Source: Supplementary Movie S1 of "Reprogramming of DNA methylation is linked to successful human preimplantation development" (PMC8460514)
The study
The authors stain human preimplantation embryos for the DNA modification 5-methylcytosine (5mC) and its oxidized derivatives, and ask how these relate to embryo development.

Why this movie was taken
To follow individual embryos without invasive handling and measure their cell cycle parameters, used to class each as developing normally or abnormally. The embryos are donated supernumerary IVF embryos, frozen, thawed as zygotes and cultured; no genetic change or drug treatment is described. Afterwards they were fixed and stained for 5mC and 5hmC, which is not shown here. Transmitted-light greyscale, no fluorescent marker; the methods describe a miniature microscope modified for dark-field illumination. One field shows a dish of micro-wells, columns lettered A to E and rows numbered, with one embryo per occupied well (17 at the start) under a shared drop of medium. One image every 5 min, played at 32 frames per second; no clock or scale bar.

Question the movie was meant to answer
How does each embryo develop over time, and does its timing and behaviour differ between wells?

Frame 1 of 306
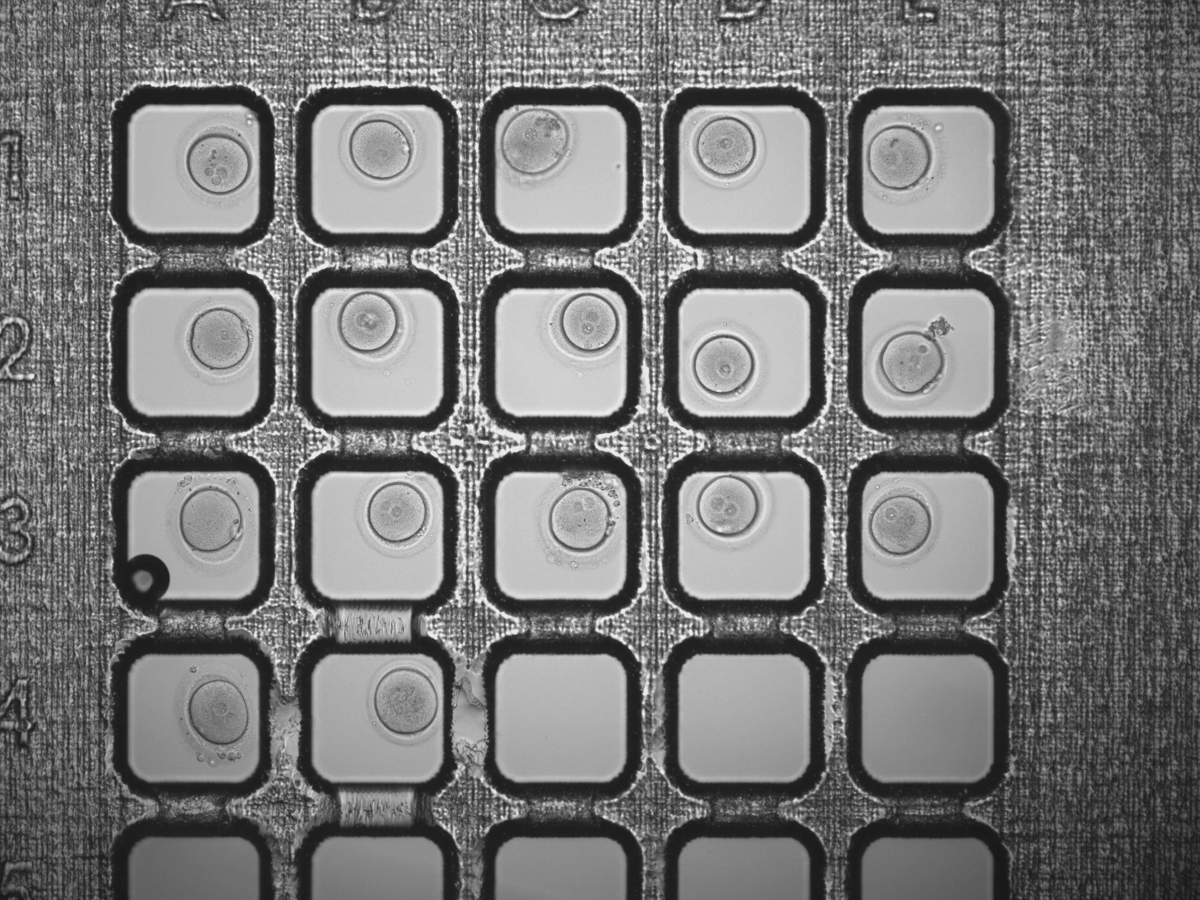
Seventeen human embryos are each at the one-cell stage, a single large cell inside its zona pellucida, the glycoprotein shell that will hold the daughter cells together. Several zygotes, including those in B2, B3 and D3, show round pronuclei, the still separate nuclei holding the maternal and paternal genomes; the small bodies inside are probably nucleolar precursors. Small bodies beside the egg, as in A3, are probably polar bodies discarded in meiosis, while the granular clumps around C3 and E2 are probably leftover cumulus cells.

Normally the pronuclei replicate their DNA, meet near the centre and lose their envelopes, and a spindle then splits the egg without growth. In human embryos these first divisions run largely on proteins and mRNAs stored in the egg, because major genome activation comes around the four- to eight-cell stage. The movie, about 25 hours long, tests how punctually and cleanly each embryo makes these divisions.

The cohort is not uniform at the start. Pronuclei are not clear in A3 or B4, which could mean they lie out of focus, have already broken down, or never formed properly. C1 holds an irregular dark cluster in its cytoplasm, possibly thaw damage. No embryo has clearly cleaved yet, so neither these differences nor the starting state predicts its fate.

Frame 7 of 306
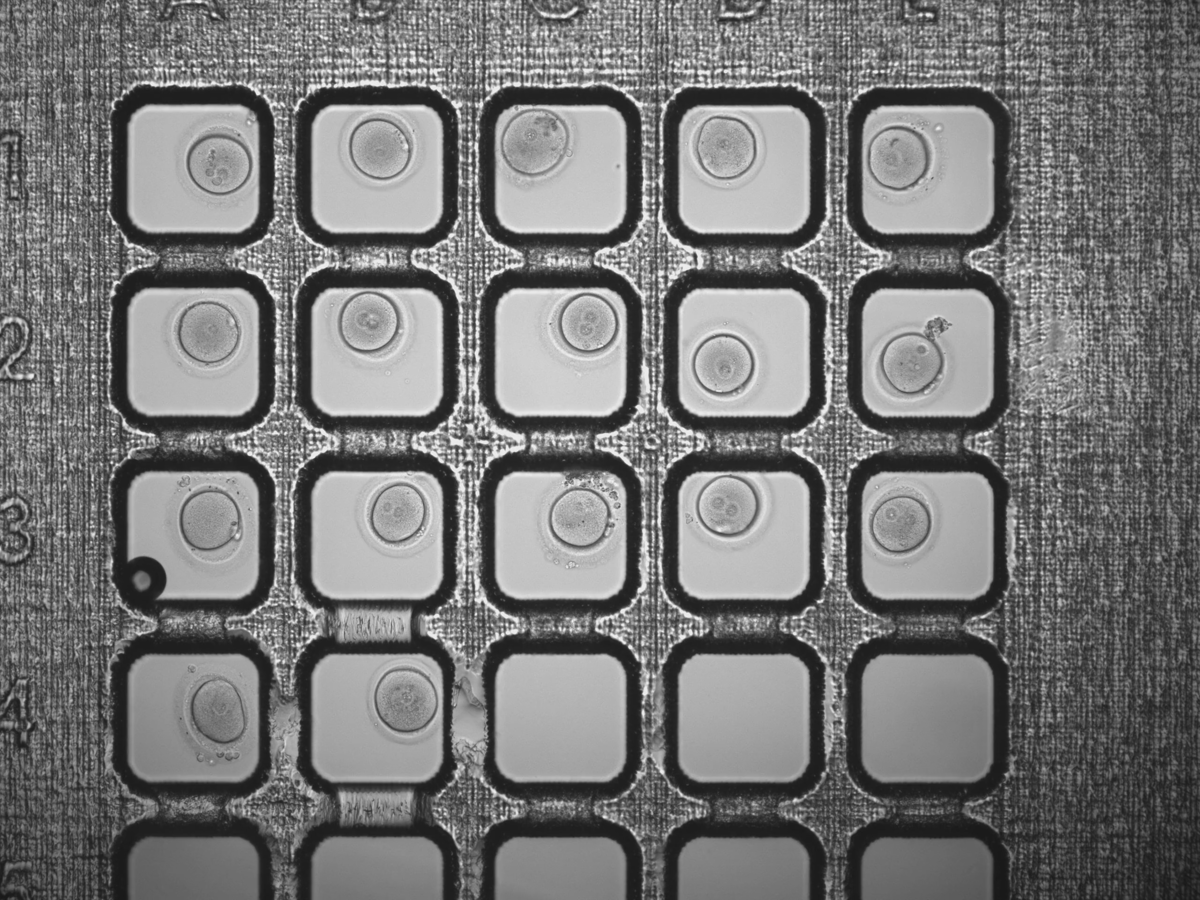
The zygotes are still in their first cell cycle after 30 minutes, and none has cleaved. Pronuclei persist in many of them: the pairs in B3, C3 and D3 remain side by side, as microtubules and dynein probably hold them before mitosis. Faint rounded structures now show near the centre of B4, so its pronuclei may simply have been out of focus earlier. A1 seems to hold more than two rounded bodies, perhaps extra pronuclei or vacuoles.

D1 develops a slightly flattened, uneven outline while small rounded bodies stay visible at its centre, so its cortex is changing shape with its pronuclei probably still intact. A4 looks narrower and less regular, from cortical contraction, shrinkage or turning, and it too keeps a clear central pronucleus. A2 shifted within the first five minutes and then stayed put, probably passive settling.

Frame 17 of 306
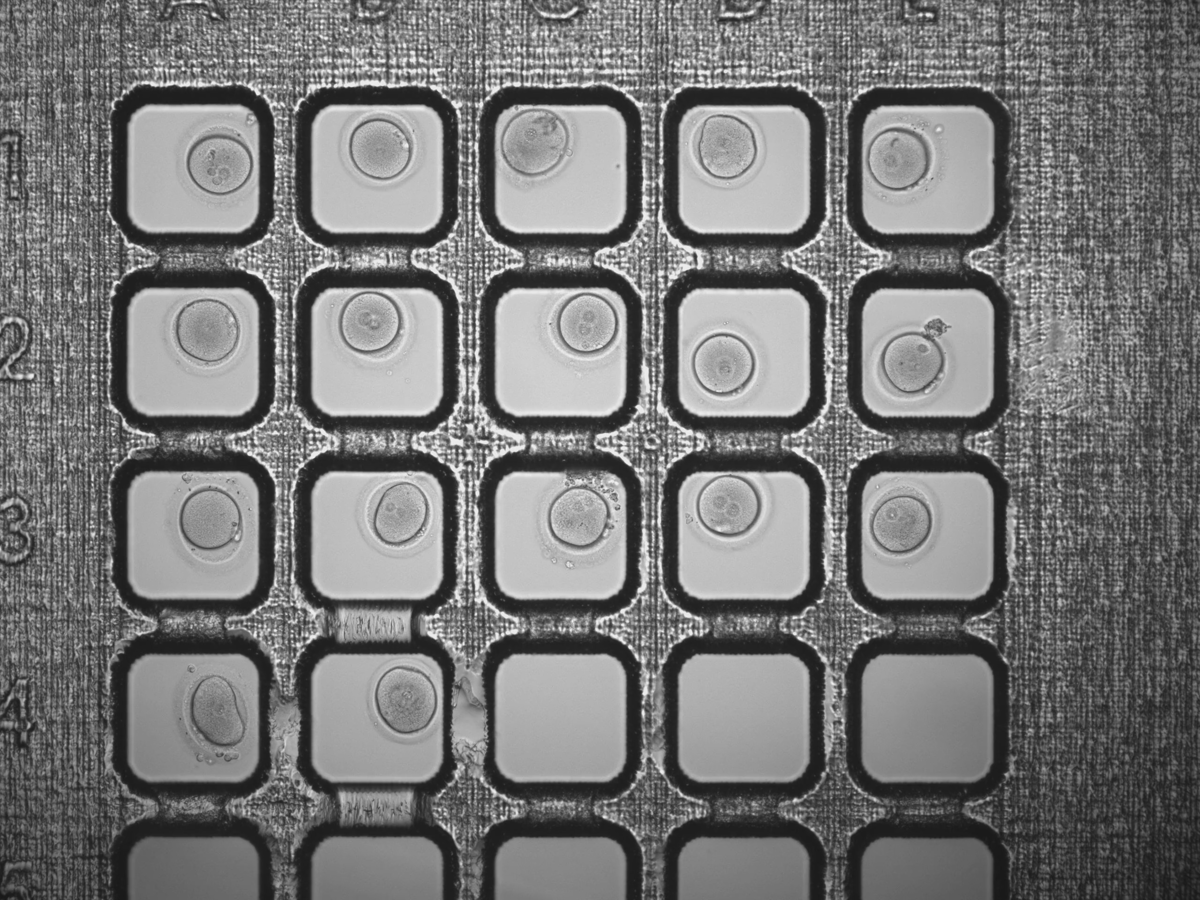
The zygotes remain in the first cell cycle at about 80 minutes, and none has cleaved, but the surfaces of two are changing shape. B3 goes gradually from nearly round to oval over the 50 minutes, while its two pronuclei stay visible and now sit off-centre. With both envelopes apparently intact, this is unlikely to be the stretching that accompanies anaphase. Actomyosin tension in the cortex is a likely cause, although rolling of an already uneven egg could contribute.

A4 goes further: one flank buckles inward and holds a shallow dent while a pronucleus remains clear at its centre. A true cleavage furrow needs a spindle, which forms only after the pronuclear envelopes break down, so this dent is better explained by abnormal cortical contraction or shrinkage.

A2's small central body becomes faint over these minutes. If it is a pronucleus, A2 may be entering mitosis, although a focus change could also dim it.

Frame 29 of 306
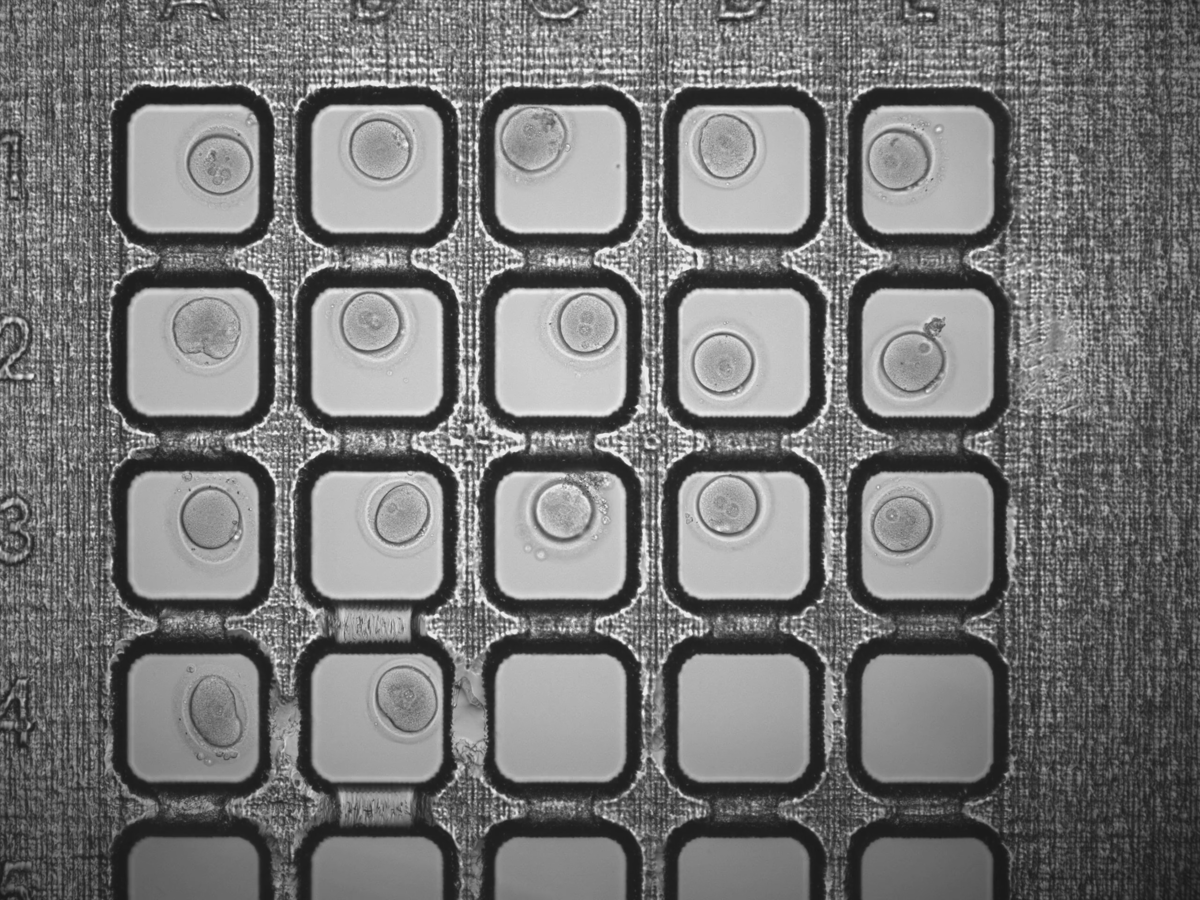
A2 is the first zygote to fold deeply. A notch appears on one side about 100 minutes into the movie, and by 140 minutes it has cut inward, with creases running toward the opposite cortex. An actomyosin ring positioned by the anaphase spindle could make such a furrow, but A2's small central body was still faintly visible until about 80 minutes. In other human embryos cleavage follows pronuclear fading by about 2.3 to 3 hours (PMC7676704), so if that body was a pronucleus, a premature cortical contraction is likelier than cytokinesis. Separate blastomeres are not clear.

A4's dent narrows and sharpens beside a pronucleus that is still intact, which again points to cortical tension without a spindle, while B4 now starts to indent.

C3 abruptly shifts and brightens between 100 and 110 minutes, and its pronuclei become hard to see. Because its debris moves too, rolling or a focus change is likelier than sudden mitotic entry, though damage is possible. E2's clear round body, probably a vacuole, becomes more distinct. Pronuclei persist in C2 and D3.

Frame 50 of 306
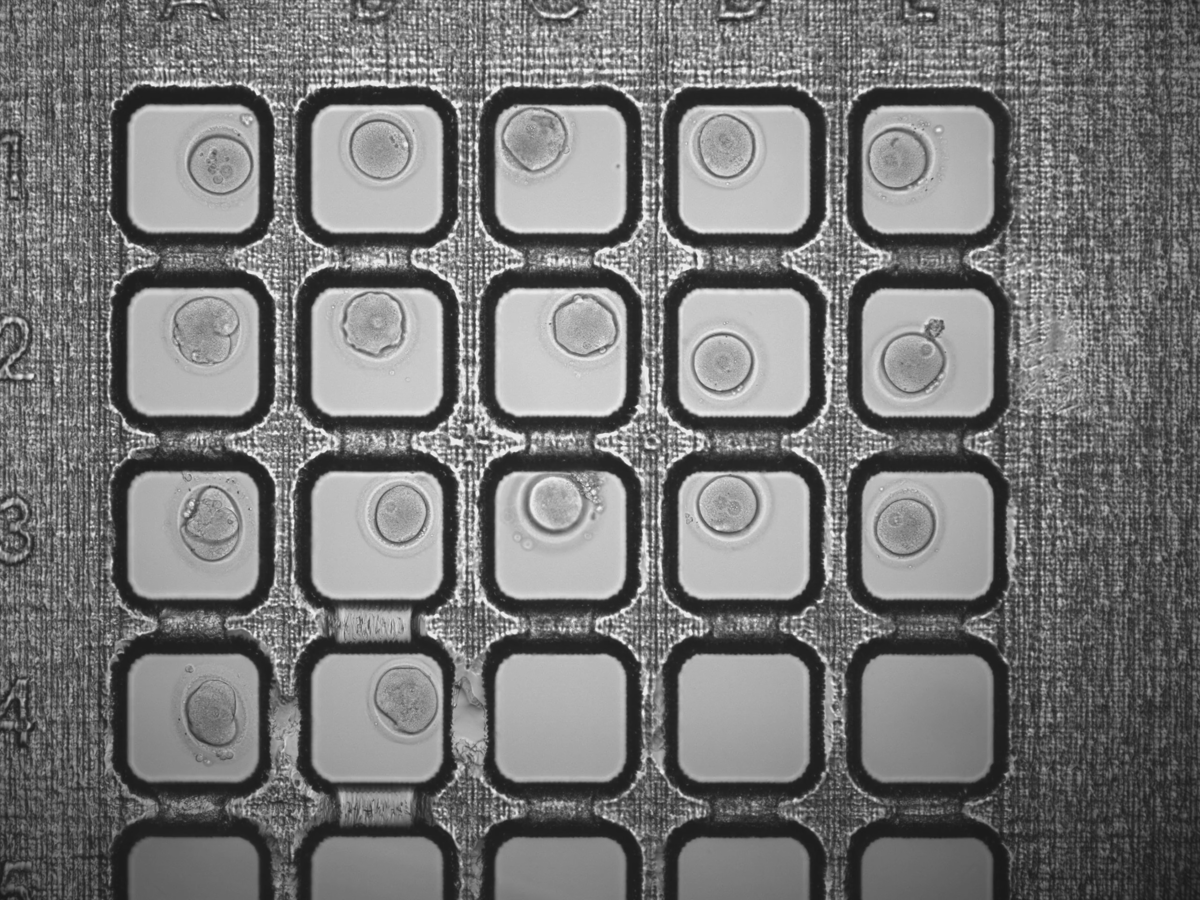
A3 completes the first cleanly partitioned cleavage: between 140 and 160 minutes a furrow splits it into two cells. Its missing pronuclei at the start were therefore probably already broken down, since mitosis usually takes a few hours from that point. By 190 minutes one daughter has a lumpy, pinched surface that persists, suggesting blebbing or fragmentation.

A2's notch relaxes without making two cells, and by about 225 to 245 minutes a second one opens on another flank beside small shed bodies, so its cortex contracts at shifting sites. A4's dent sharpens into a one-sided notch while its pronucleus stays intact, again a furrow without mitosis.

In C2 the pronuclei fade by about 210 minutes as the cortex becomes scalloped, so it has probably entered mitosis. B2 ruffles too: one of its central bodies fades by about 195 minutes, but a clear round body remains, leaving envelope breakdown uncertain. Similar "pseudofurrows" of the actomyosin cortex are known from human zygotes before cleavage, and prolonged ones are linked to poorer development.

B4's dent deepens, then partly relaxes, favouring unstable cortical tension over division. B3 and D3 still hold pronuclei, so the cohort is increasingly out of step.

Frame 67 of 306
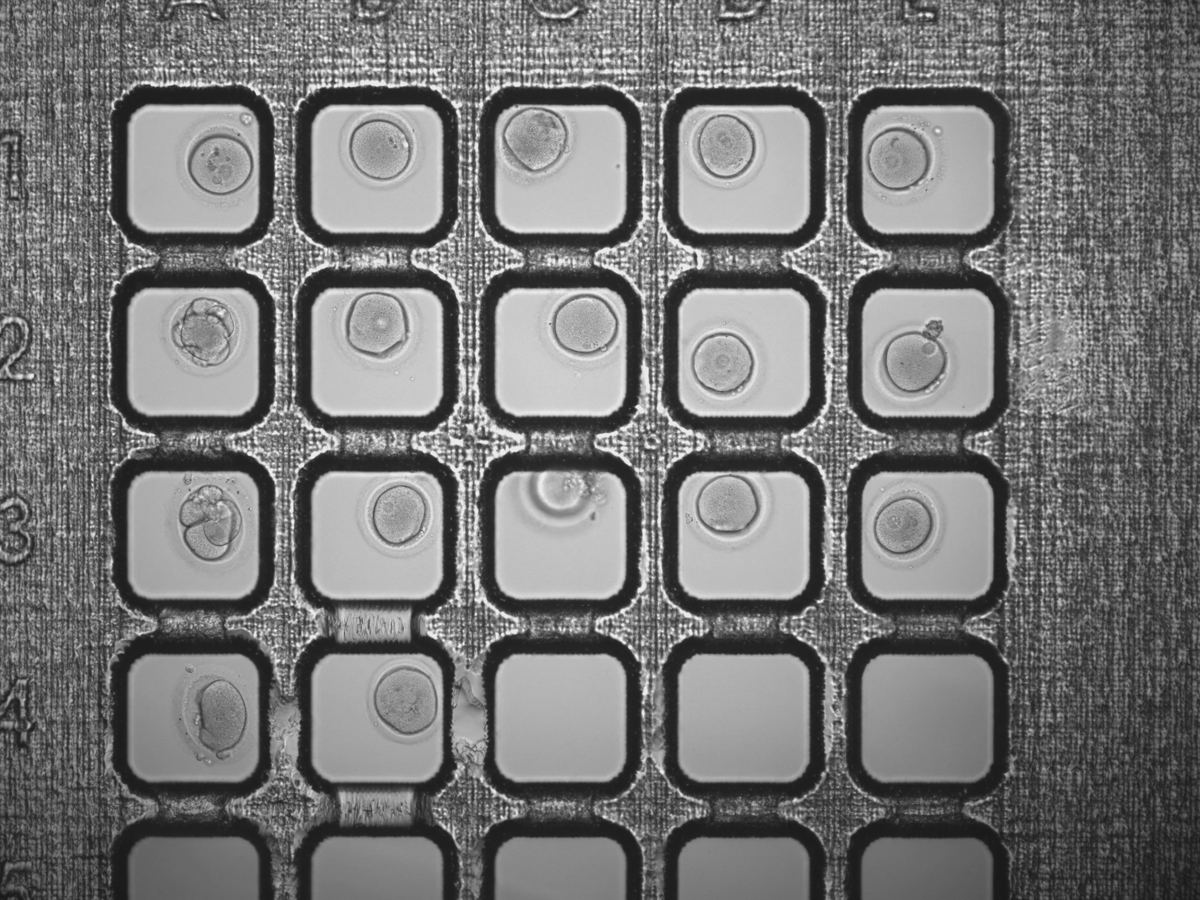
A2's cortex turns openly chaotic: its second, one-sided furrow deepens until about 290 minutes, and by 330 the egg has broken into several unequal rounded bodies. This is a better candidate for its first cytokinesis than the earlier notch, though some bodies may be anucleate fragments and a multipolar spindle is possible but unproven. A3, already divided, also fragments. The pinched surface noted earlier swells into a cluster of vesicle-like bodies while the large cells shift against each other, probably because the cortex detaches from, or contracts against, the membrane.

C2 smooths from scalloped to round by about 290 minutes without dividing, so its folds were reversible pseudofurrows. B2 stays faceted but is settling, still with its central body. B4 also rounds up. A4's deep notch lasts until about 300 minutes beside a visible pronucleus, then relaxes within some 20 minutes as the pronucleus fades, leaving a narrow egg against one side of its zona.

D3's pronuclei fade by 330 minutes, suggesting envelope breakdown, while B3 keeps a visible pronucleus. C3 drifts out of focus, so its stage is now unreadable.

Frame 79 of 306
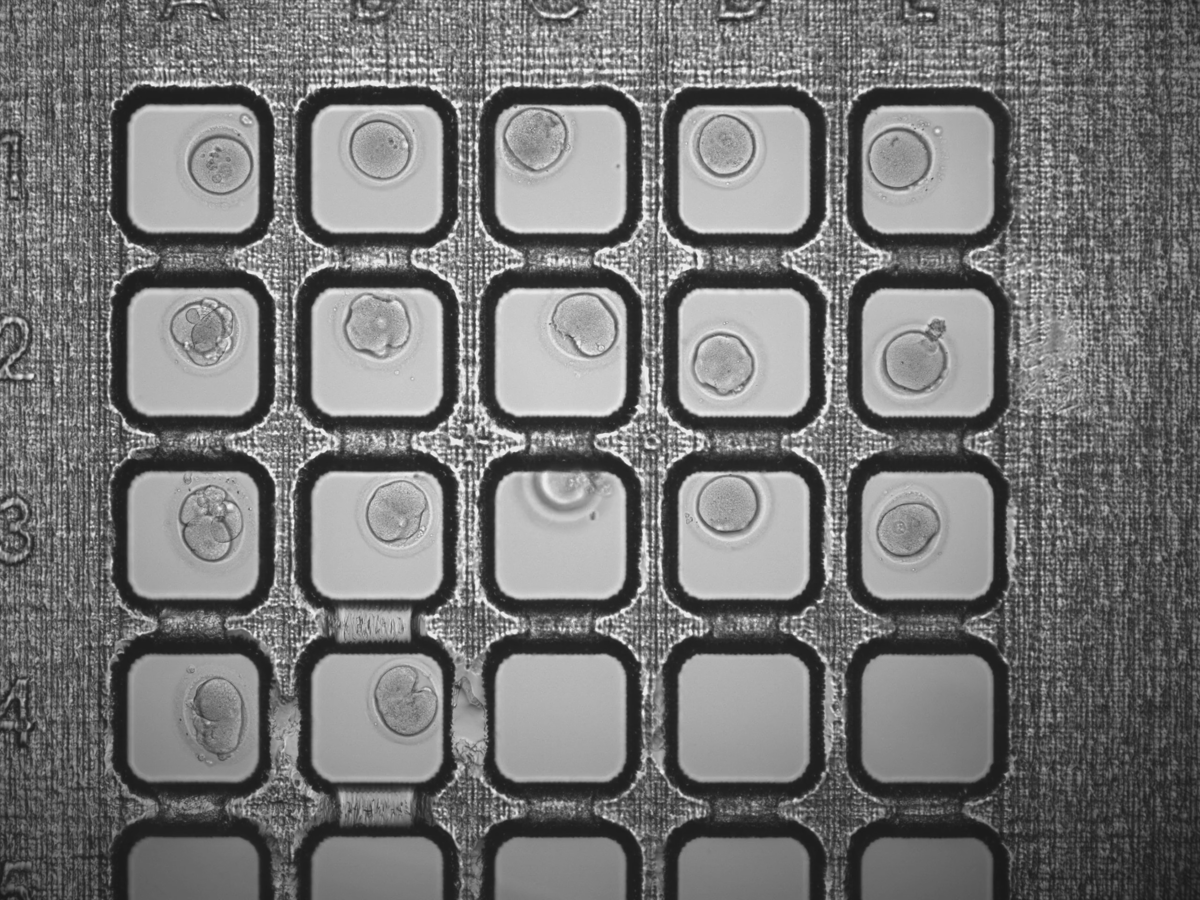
The cohort moves further into its first mitosis, and cortical contraction spreads. E1's pronuclei fade into evenly granular cytoplasm by about 340 minutes, and D2's fade at about 360 as its cortex becomes scalloped, so both have probably undergone envelope breakdown. B3 shows the opposite order: its cortex notches from about 345 minutes while a pronucleus is still visible, and that pronucleus becomes hard to see only by about 390. No spindle could yet have placed this notch, so it is a pseudofurrow. E3 dents with a rounded central body still visible, probably a pronucleus.

C2, smooth until about 370 minutes, buckles along one flank by 390. Its pronuclei faded roughly three hours ago, so this could be true furrow onset, although the uneven edge could still relax. B4 indents over the last 10 to 15 minutes, with creases running inward from one side. That is faster than its earlier dents and may be a one-sided cleavage. B2 reverses its settling and becomes deeply lobed around its persistent central body.

A2's fragments and A3's cells keep rearranging without a clean new division.

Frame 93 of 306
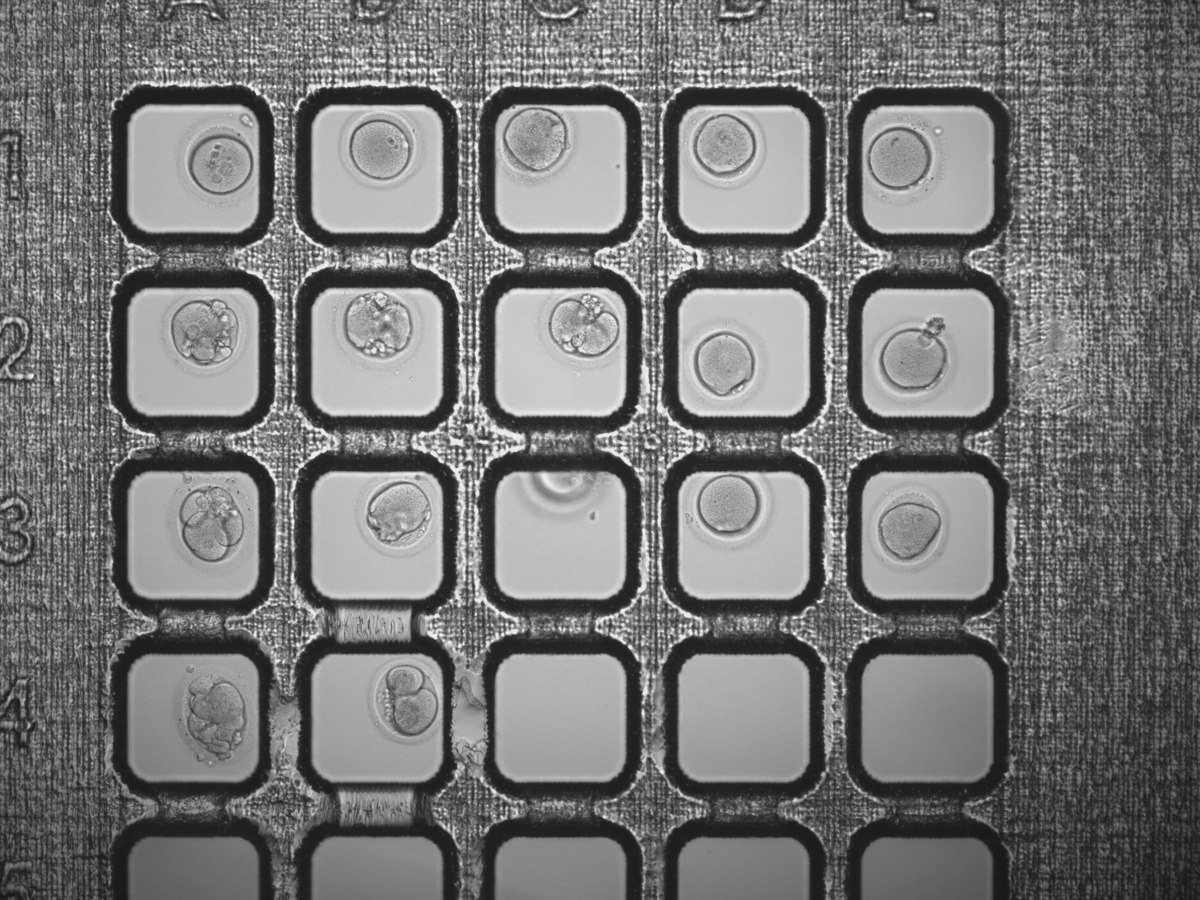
Cytokinesis now spreads through the cohort, and much of it comes with fragmentation. B4's one-sided furrow cuts through by about 400 to 415 minutes, giving two large cells, so that fast indentation was a real cleavage. Small bodies then collect along one side of them. C2's buckled flank also proves to be a furrow: two large cells appear by 425 minutes, but the cleft sheds vesicle-like bodies and the embryo looks multi-part by 460.

B2 pinches into two main lobes with fragments at both ends of the cleft, although complete separation is unclear. Its central body is still there as the cleft forms, so it was probably a vacuole rather than a pronucleus. A4 breaks into unequal bodies. Cortical actomyosin probably pinches off cytoplasm beside the furrows; whether fragments carry chromosomes cannot be seen.

B3 blebs heavily along one side, sooner after its pronucleus became hard to see than cleavage usually comes, so vigorous cortical contraction remains likelier than division. D2 smooths without dividing. E3's central body fades at about 450 to 460 minutes as its outline becomes angular, consistent with envelope breakdown, while D1 still holds rounded, probably pronuclear structures.

